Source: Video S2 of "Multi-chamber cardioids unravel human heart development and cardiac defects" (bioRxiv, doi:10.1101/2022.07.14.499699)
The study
The authors grow cardioids, heart organoids made from human pluripotent stem cells, with the identity of different embryonic heart compartments, including left ventricle (LV) and right ventricle (RV). They also place two or three young cardioids together so that they develop as one multi-chambered structure.

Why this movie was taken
To look at the motion of a two-chambered cardioid made from one LV cardioid (right) and one RV cardioid (left), imaged whole in a single panel. In the general protocol, the cardioids are put together on day 3.5 of differentiation. It is a widefield phase-contrast recording, so there is no fluorescent marker and grey levels report no molecule. It was recorded at 100 frames per second; the file repeats some frames, so its playback timing is uncertain. The age at filming (the paper's contraction recordings are from day 6.5 and 9.5), the cell line (WTC or H9 in the study) and the scale are not stated for this movie. No mutation or drug treatment is mentioned.

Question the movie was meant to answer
Does either part of the joined cardioid move, and if so, when and where, and how do the movements of the two parts relate to each other?

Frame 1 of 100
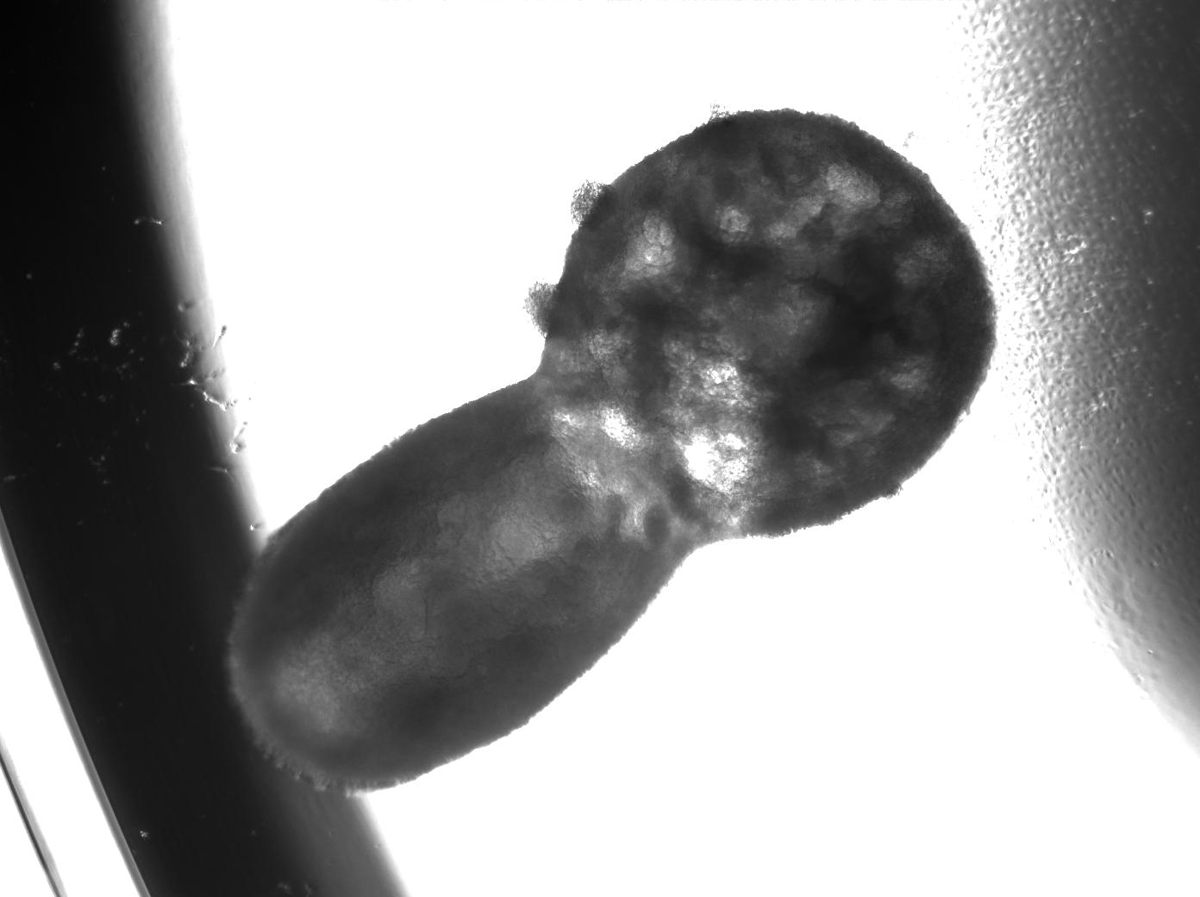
Two heart organoids grown from human pluripotent stem cells have joined into one body: the elongated RV cardioid on the left and the rounder LV cardioid on the right, meeting at a broad waist. The tissue looks continuous across this junction, which suggests the two have fused, although transmitted light cannot show whether their cardiomyocytes are electrically coupled.

In cardiomyocytes generally, an action potential admits calcium, which triggers further calcium release from the sarcoplasmic reticulum and makes the sarcomeres shorten; gap junctions pass the depolarisation from cell to cell. Early human cardiomyocytes can also fire spontaneously, so either chamber could act as pacemaker. The recording tests whether each part beats, and whether one wave crosses the waist, each keeps its own rhythm, or a quiet part is merely pulled by its neighbour.

The RV part has a smooth outline and fairly even paler centre, consistent with a cavity inside a thicker wall. The LV part is patchier, with light pockets that may be several smaller cavities or thin regions, concentrated near the junction. Small clumps on its margin are probably shed or loosely attached cells. One frame cannot show whether either part is relaxed or contracting, so this shape serves only as the reference.

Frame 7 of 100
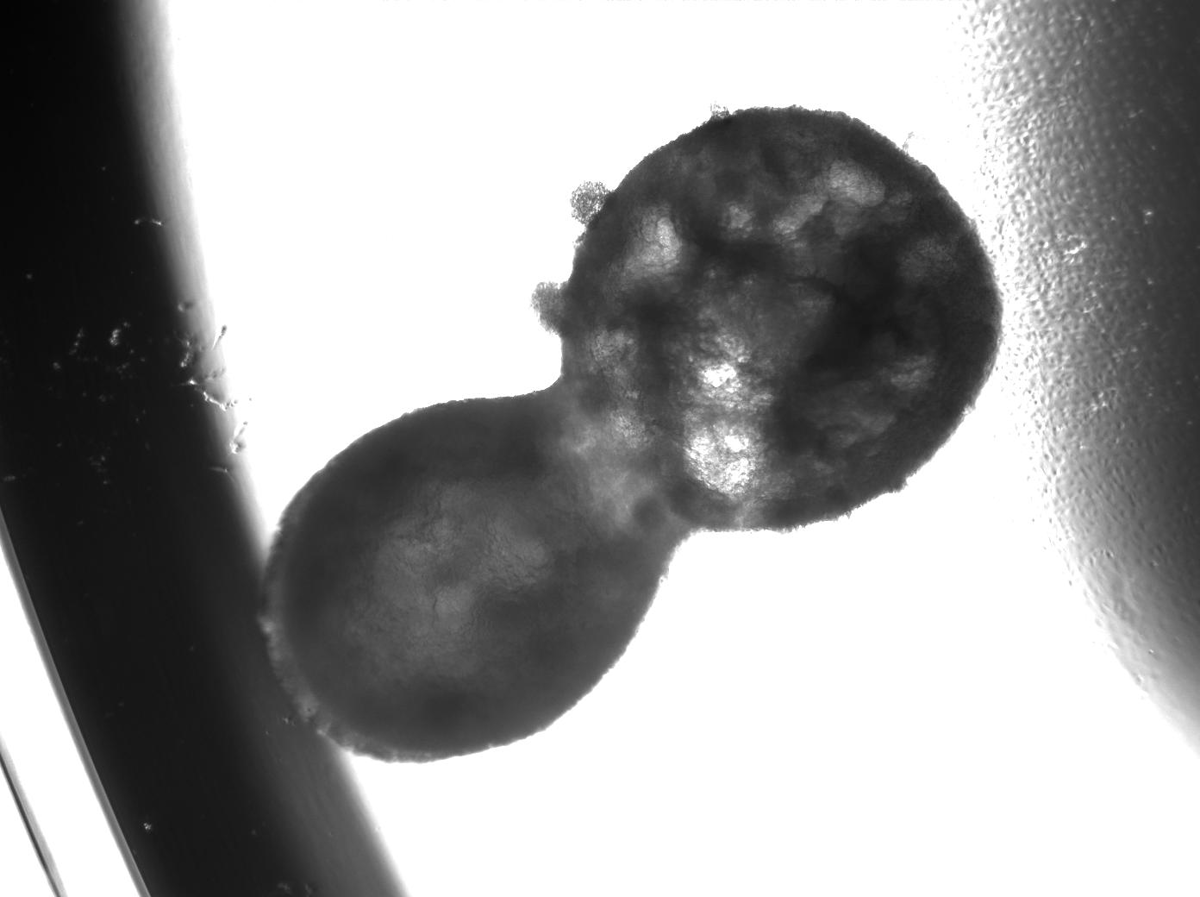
The RV part is moving when the interval opens: it shortens along its length and widens into a rounder sac, with most of the change early and little further change over the middle of the interval. The LV part barely changes during this phase, so the two are not moving as one unit. The slowing fits wall recoil after an earlier squeeze had elongated the RV, but active shortening of lengthwise cardiomyocytes could look similar; outline alone cannot separate them.

While the RV is nearly quiet, the LV begins a small movement of its own. The flank opposite the attached clumps draws in, then the other flank draws in, by about 1% of the LV's diameter, and tissue at the waist is nudged toward the RV. LV cardiomyocytes are probably contracting in sequence, because the RV is too still to be pulling them.

By the current frame a sharper change follows at the junction. The waist narrows, its pale patches darken, the adjoining LV margin is drawn inward and the LV's far side shifts outward. Cardiomyocytes around the junction are probably contracting next, thickening the wall and perhaps displacing fluid between cavities.

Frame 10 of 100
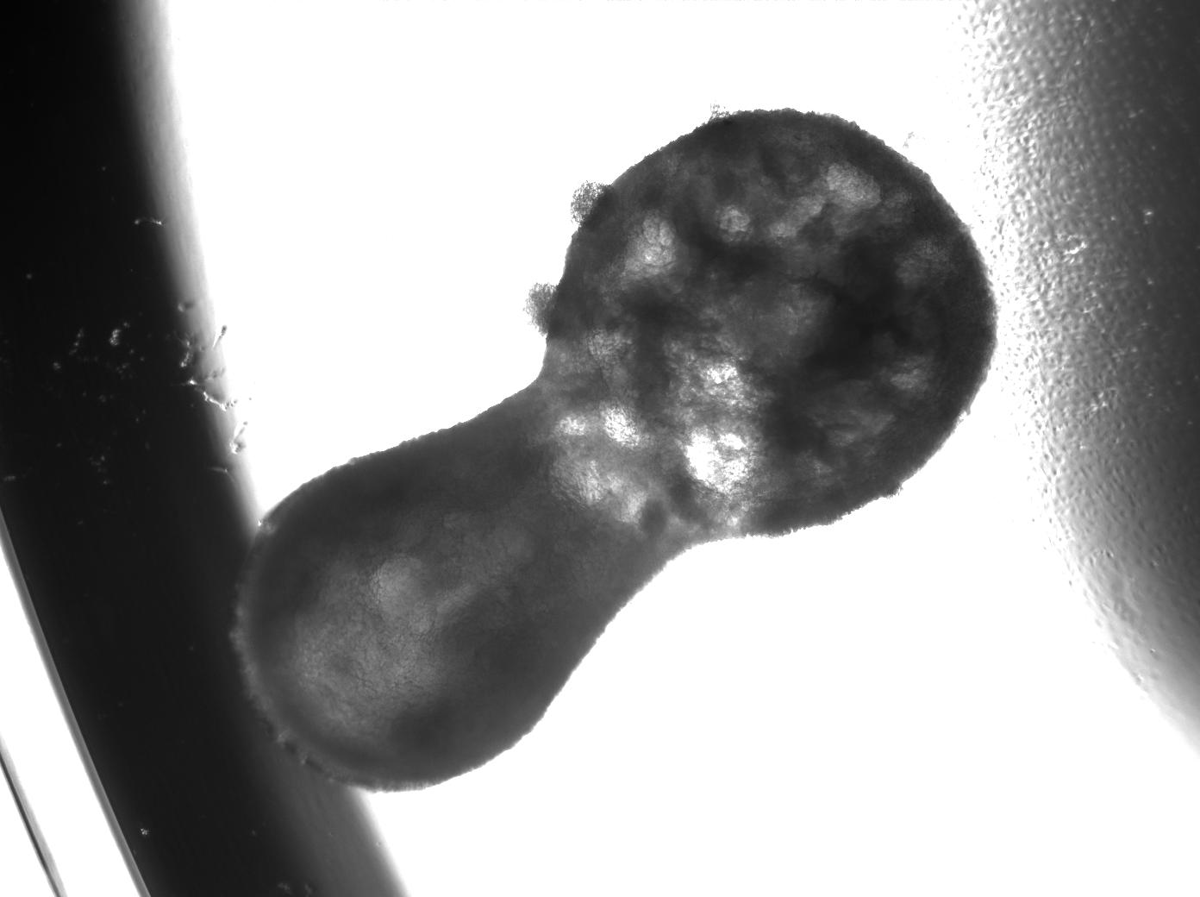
The RV cardioid is now contracting in sequence, starting at the junction and spreading toward its free end. The wall beside the waist indents first; the narrowing then lengthens into a broad neck that takes in about half of the RV, and the change is largest at the end of the interval. Meanwhile the free end stays wide and is pushed outward, and the paler centre shifts toward it. Cardiomyocytes near the junction are probably squeezing circumferentially and driving luminal fluid into wall that has not yet contracted.

The junction first tightens a little further, then its pale patches reopen and the adjoining LV margin moves back toward the RV. The LV's far side, pushed out by about 2% of its diameter at the tightest point, swings back at the same time. The LV and junction are therefore probably relaxing as the RV contracts, although refilling or stretch by the RV could add to this. The order, LV then junction then RV, fits excitation passing from the LV into the RV, but one beat cannot prove coupling.

Because squeezing elongates the RV, its earlier rounding was more likely relaxation than lengthwise shortening.

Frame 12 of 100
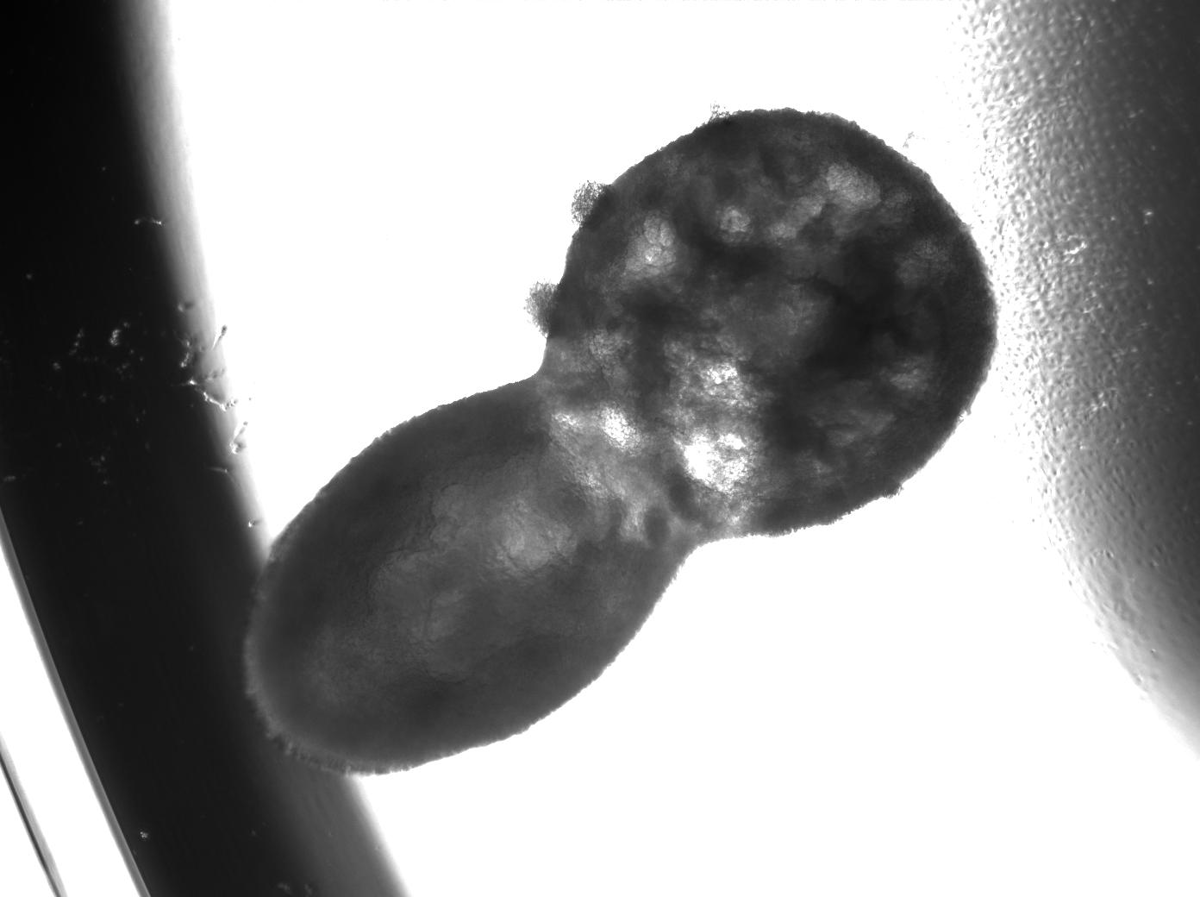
The contraction has now travelled to the RV's free end, while the wall near the junction relaxes. The narrow neck widens until the RV is an almost even tube, then becomes the broad part of an egg shape as the free end tapers and draws back slightly. The paler centre moves back toward the junction at the same time, so luminal fluid is probably being pushed from the squeezing end into the relaxed part. With no outlet visible, the beat seems to shuttle fluid within the chamber rather than eject it.

Elastic recoil of the neck could explain part of the refilling. It would not easily explain the taper, because the relaxed RV was a rounder sac, so cardiomyocytes at the free end are probably actively shortening.

The LV stays almost still, so it is not pulling the RV through this phase. The pale region on the RV side of the waist is narrowed as the RV bulges against it, which could be passive compression. This junction-to-tip sequence strengthens the case for a wave conducted within the RV, but does not by itself show that it came from the LV.

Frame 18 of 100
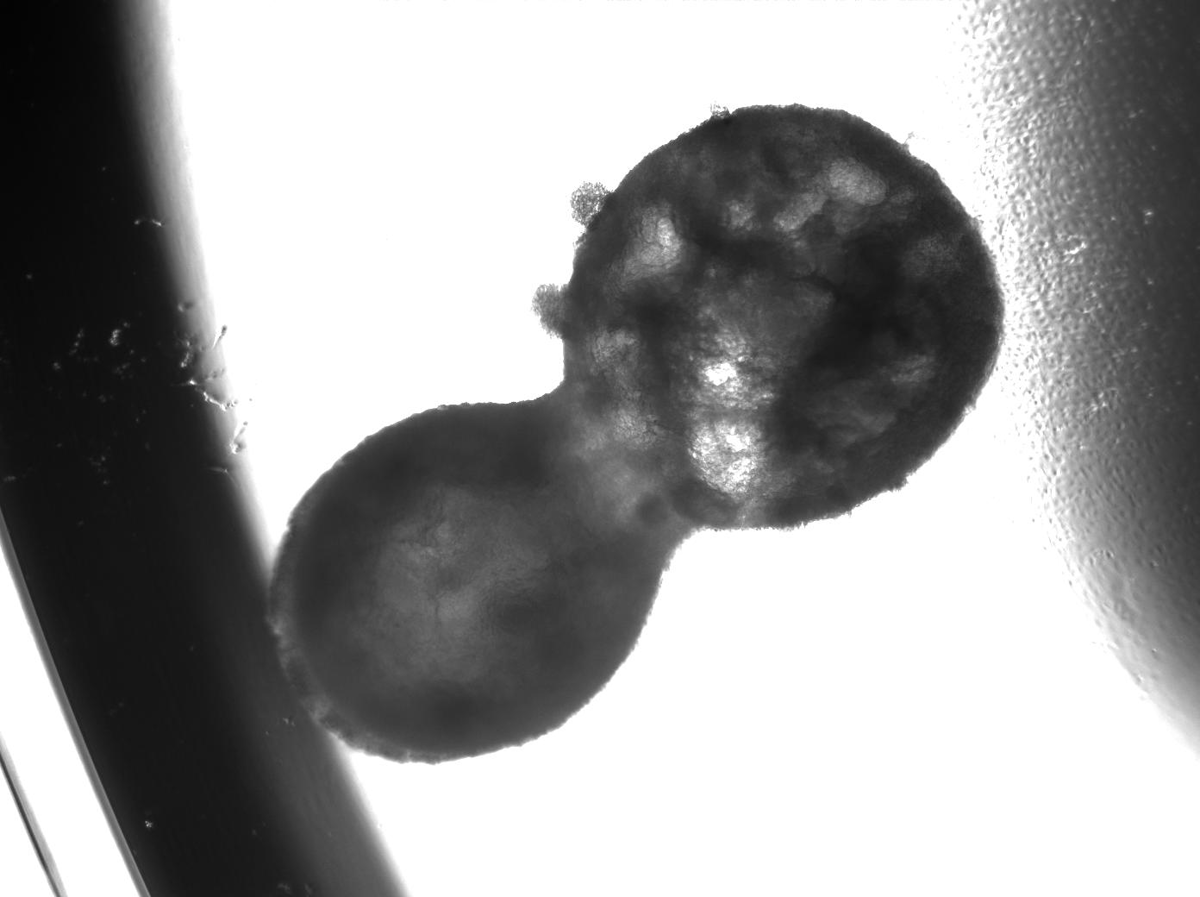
The RV cardioid finishes one beat, and a second begins, this time visibly on the LV side. First the RV's free end relaxes: its taper disappears as the chamber shortens and widens, quickly at first, then with little further change through a quiet phase. The blunt ovoid it settles into is probably the RV's relaxed state.

During that quiet phase the LV deforms first. The flank opposite the clumps draws in while the other flank bulges slightly, then this second flank draws in and tissue at the waist is pushed toward the RV. The RV outline is almost still, so it cannot be pulling the LV; LV cardiomyocytes are probably contracting in a wave that crosses the chamber.

Only then does the junction contract. Its pale patches darken, the waist narrows and the LV's adjoining margin draws inward, abruptly in the last step. The LV's far margin swings outward at that moment, so the LV body is probably displaced or taking up fluid after its own squeeze. The RV wall beside the waist is just starting to indent, while its free end stays broad and is drawn toward the junction. The repeat of LV, junction, RV makes coincidence less likely and favours a pacemaker on the LV side.

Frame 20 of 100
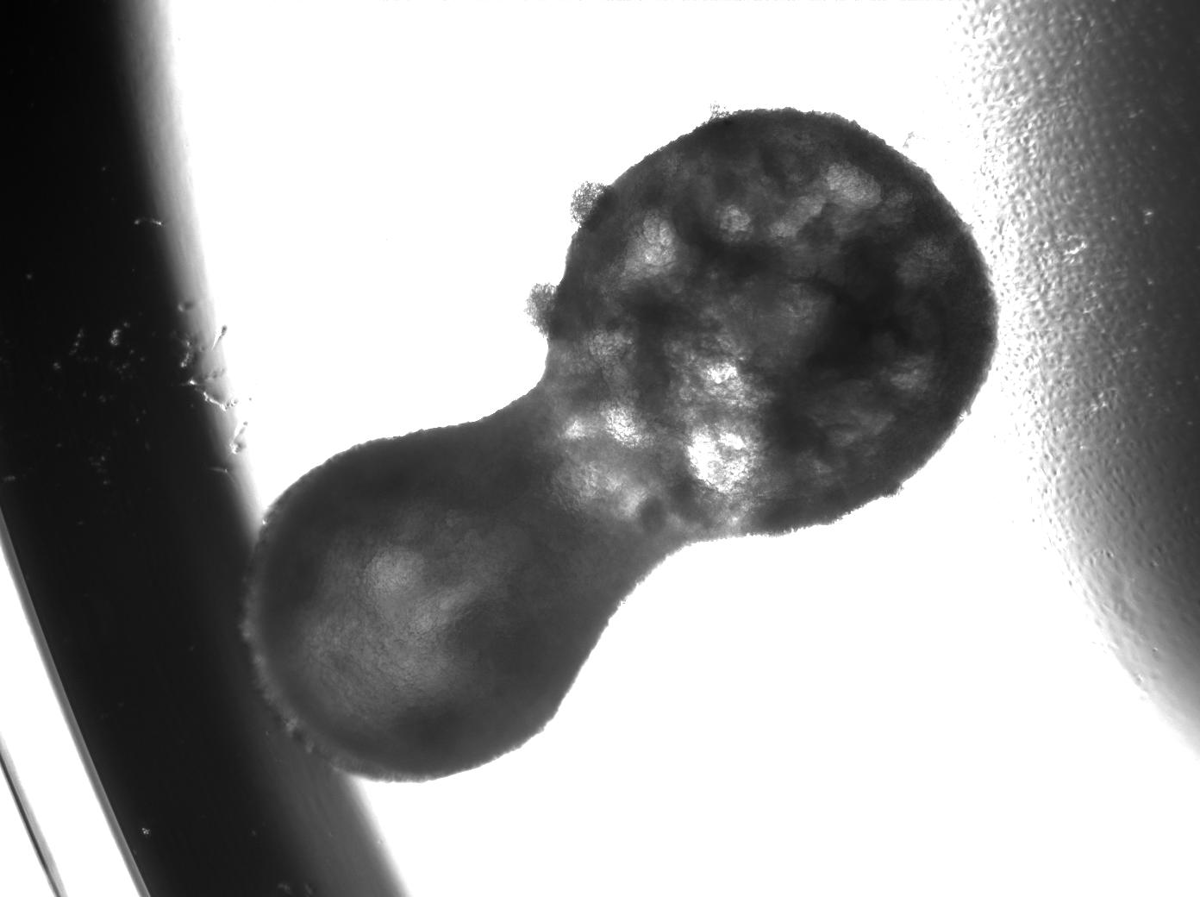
The second beat now spreads from the junction into the RV, repeating the first beat's pattern. The RV wall beside the waist indents further, then the narrowing lengthens toward the middle of the chamber. Most of the change comes in the last step, when the free end is pushed outward while staying broad. The tissue near the waist darkens as the paler centre shifts toward that end, so contracting cardiomyocytes are probably thickening the wall there and moving luminal fluid into the still-relaxed part.

The junction's pale patches reopen and the adjoining LV margin moves back toward the RV. The LV's far margin returns inward by about 2% of the chamber's diameter, nearly to its resting place. This fits relaxation and recoil after the LV and junction contractions, rather than a second LV squeeze.

LV movement and then junction tightening have now preceded the RV squeeze in both beats, strengthening the case for one-to-one coupling. Conduction from the LV is the likeliest link, although the RV could be triggered partly by stretch at the waist.

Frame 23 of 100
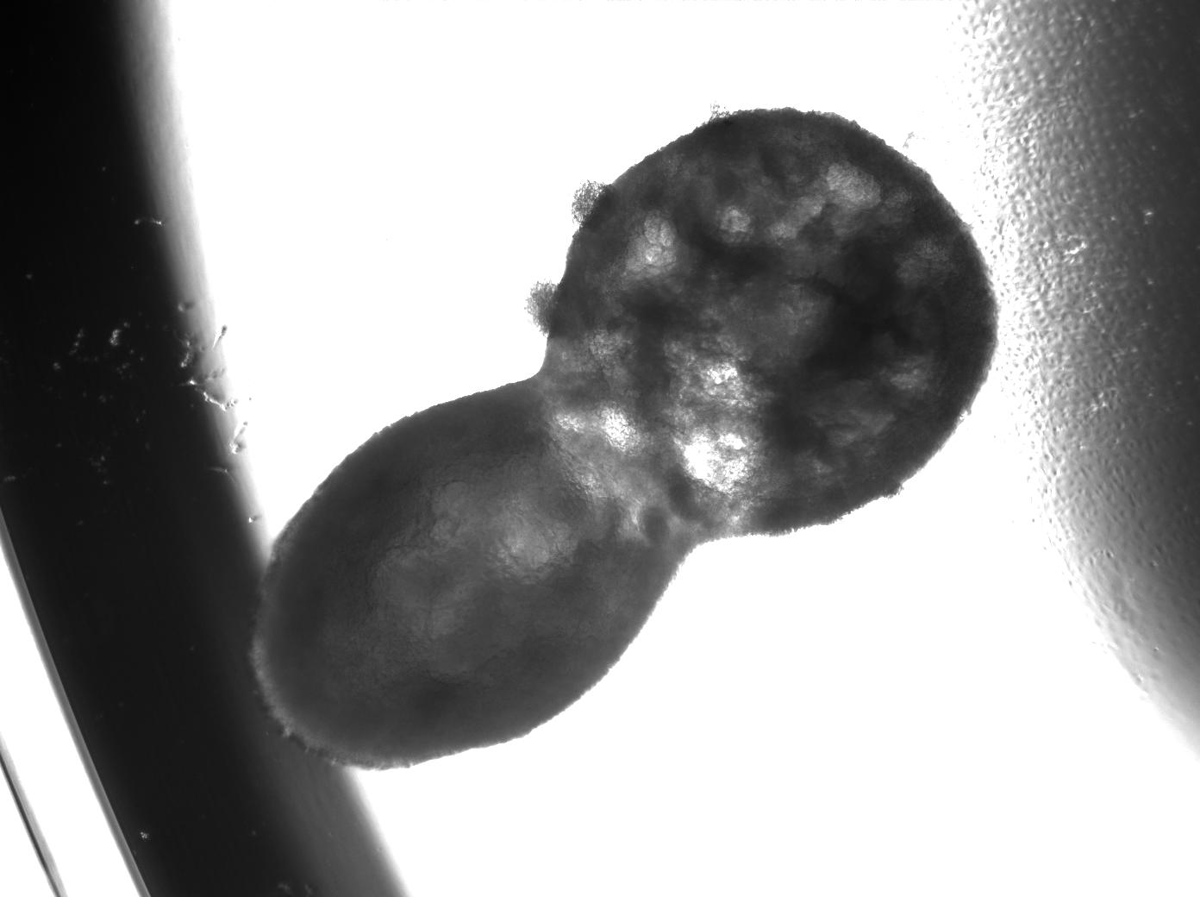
The second RV beat runs out to the free end while the tissue behind it relaxes. The neck beside the waist first widens until the chamber is nearly a straight tube. The RV then becomes egg-shaped, broad near the waist and tapered at the tip. In the last step the tip draws back and loses its remaining pale patch, while the chamber shortens and widens. The tip wall is probably thickening around a shrinking lumen and sending fluid back toward the junction, where the pale centre now lies, although early relaxation may contribute to the rounding.

The same direction in both beats suggests that excitation enters the RV at one stable place, the waist. Early embryonic heart tubes likewise show slow, travelling contractions before fast-conducting tissue matures; the RV wall may conduct slowly for a similar reason.

The LV remains nearly still, so this phase belongs to the RV. The pale region at the waist flattens again as the refilling RV presses on it, supporting passive compression.

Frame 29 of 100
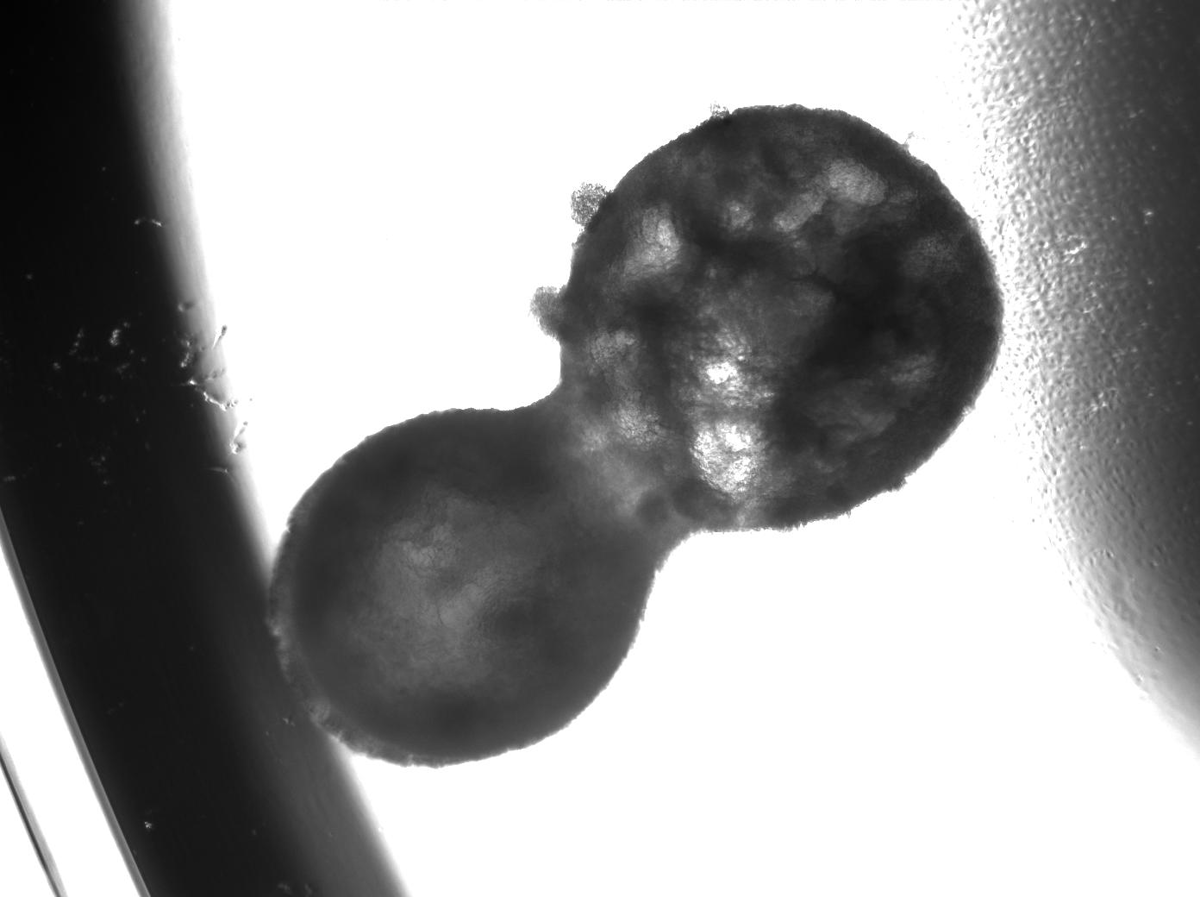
The RV completes its second beat and, after a quiet phase, a third begins in the LV and passes to the junction. The free end relaxes first: its taper broadens into a blunt sac and the bulge near the waist flattens as fluid probably redistributes, after which the outline hardly changes.

In that pause the LV moves again. The flank opposite the clumps draws in, then the other flank, and the waist tissue is pushed toward the RV, as before the second beat. The junction then tightens abruptly, its pale patches dimming and the adjoining LV margin drawing inward, while the LV's far margin swings outward. In the last step the RV wall beside the waist indents into a short neck. The rest of the RV rounds up and its pale centre shifts toward the free end, which itself is drawn toward the junction, so early squeezing near the waist is probably filling a still-relaxed chamber.

Beats now recur every 10–11 frames, suggesting a regular pacemaker with one RV wave per LV contraction. Because the LV moves before the junction or RV, the pacemaker is probably on the LV side.

